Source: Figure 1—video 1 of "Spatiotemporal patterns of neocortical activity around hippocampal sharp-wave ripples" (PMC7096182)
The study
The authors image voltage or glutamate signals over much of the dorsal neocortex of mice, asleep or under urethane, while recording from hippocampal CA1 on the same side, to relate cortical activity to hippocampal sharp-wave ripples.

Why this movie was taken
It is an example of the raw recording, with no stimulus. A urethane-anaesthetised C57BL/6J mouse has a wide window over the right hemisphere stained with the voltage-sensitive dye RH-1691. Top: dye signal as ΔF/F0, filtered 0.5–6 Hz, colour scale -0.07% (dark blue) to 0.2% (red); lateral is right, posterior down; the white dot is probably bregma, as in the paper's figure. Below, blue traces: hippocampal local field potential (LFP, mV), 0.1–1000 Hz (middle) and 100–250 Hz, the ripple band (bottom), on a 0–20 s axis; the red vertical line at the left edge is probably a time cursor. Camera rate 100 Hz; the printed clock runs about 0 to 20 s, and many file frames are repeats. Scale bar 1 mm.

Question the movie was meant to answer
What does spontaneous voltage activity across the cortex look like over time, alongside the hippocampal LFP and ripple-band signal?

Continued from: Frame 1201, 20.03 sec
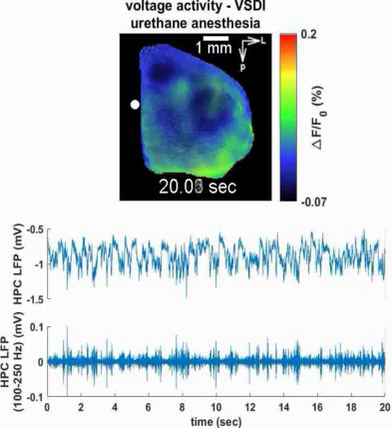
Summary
Under urethane, the mouse neocortex generates its own activity. Recurrent and long-range excitation, probably with thalamic drive, depolarise regional populations together; adaptation, inhibition and lost drive probably end each up state. RH-1691 reports these mainly subthreshold swings in superficial layers.

The cortex began regionally split (0.03 s), then alternated between broad up states (including 1.08, 2.03, 4.13, 5.76, 7.88, 8.75, 11.7 and 18.96 s) and deep, probably down, states (including 2.83, 5.13, 6.96, 8.46, 11.1, 15.73 and 18.28 s), with patchy regional exchanges between. Recovery often ran from anterior or lateral to posteromedial areas within 0.1–0.3 s (3.06–3.26, 5.26–5.46, 7.0–7.16, 9.03–9.23 s) or began across the anterior two-thirds together (15.8 s), but elsewhere started from separate foci (7.56, 8.5, 11.2 s). Shutdown was near-simultaneous or piecemeal.

CA1 fired clustered ripple-band bursts, notably near 1.2, 2.8, 3.5, 7.6–8.3, 10.0, 12.0, 13.0, 14.8 and 19.9 s. Many overlapped posteromedial activation, some cortical silence, and several strong cortical peaks lacked them. Coupling therefore looks loose but biased toward posteromedial cortex, in an unknown direction.

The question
The movie clearly shows what spontaneous cortical voltage activity looks like: irregular, sub-second cycles of regional and near-global depolarisation, with waves, separate foci and deep silences. The frames at 5.46 s (posteromedial peak), 8.43 s (near-silence with two islands) and 13.86 s (patchy mosaic) show this range.

It only partly answers how that activity relates to the hippocampus. Around the 25 tallest ripple-band peaks the retrosplenial signal is on average raised (about 0.04% against 0.01% at random times), most about 50 ms later, while somatosensory and motor cortex are not. CA1's LFP is also lower when retrosplenial cortex is depolarised (correlation about -0.45). Single events vary: bursts overlap retrosplenial activity near 10.8, 12.0, 14.8, 18.0 and 19.9 s, yet the 5.46 s peak has little ripple power and a burst near 13.5 s meets cortical silence. High CA1 LFP with a quiet ripple band often meets cortical silence (5.13, 6.96, 8.46, 15.73 s), but at 2.83 s the LFP was low and bursting. The paper's averaged movie of voltage activity around ripples under urethane also peaks posteromedially, with anterolateral cortex low, and starts rising more than 0.1 s before the ripple. Individual ripples were not marked here, so timing and causality remain open.

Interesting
1. Posterior cortex restarts after anterior and lateral areas, behind a sharp border, in six of the nine deepest silences (3.06, 5.36, 7.1, 9.1, 15.86, 18.4 s), but not after 7.38, 8.48 or 11.1 s. It may need more convergent input or receive thalamic drive later. Somatosensory-to-visual and somatosensory-to-retrosplenial waves are known in anaesthetised mice (PMC5401891). The delay is fairly clear, the cause unknown. Test: map onset latency over many cycles, with thalamic recording and local silencing.

2. A posterolateral patch, perhaps auditory or temporal association cortex, survives several silences (6.86–6.96, 8.43, 18.26 s), then in two cases drops as others activate (7.16, 18.43 s), but is silent at 15.73 s. It may have independent input and then adapt or be inhibited. Confidence is moderate. Test: map it with sound and record its excitatory and inhibitory conductances.

3. Somatosensory and anteromedial, probably motor, cortex often activate together (1.36, 2.26, 15.86 s; correlation about 0.7 over the movie) but separate at 13.86 and 18.43 s. Their coupling may depend on state or on which subregion is active. Confidence is moderate. Test: measure state-resolved correlations, then silence their reciprocal projections.

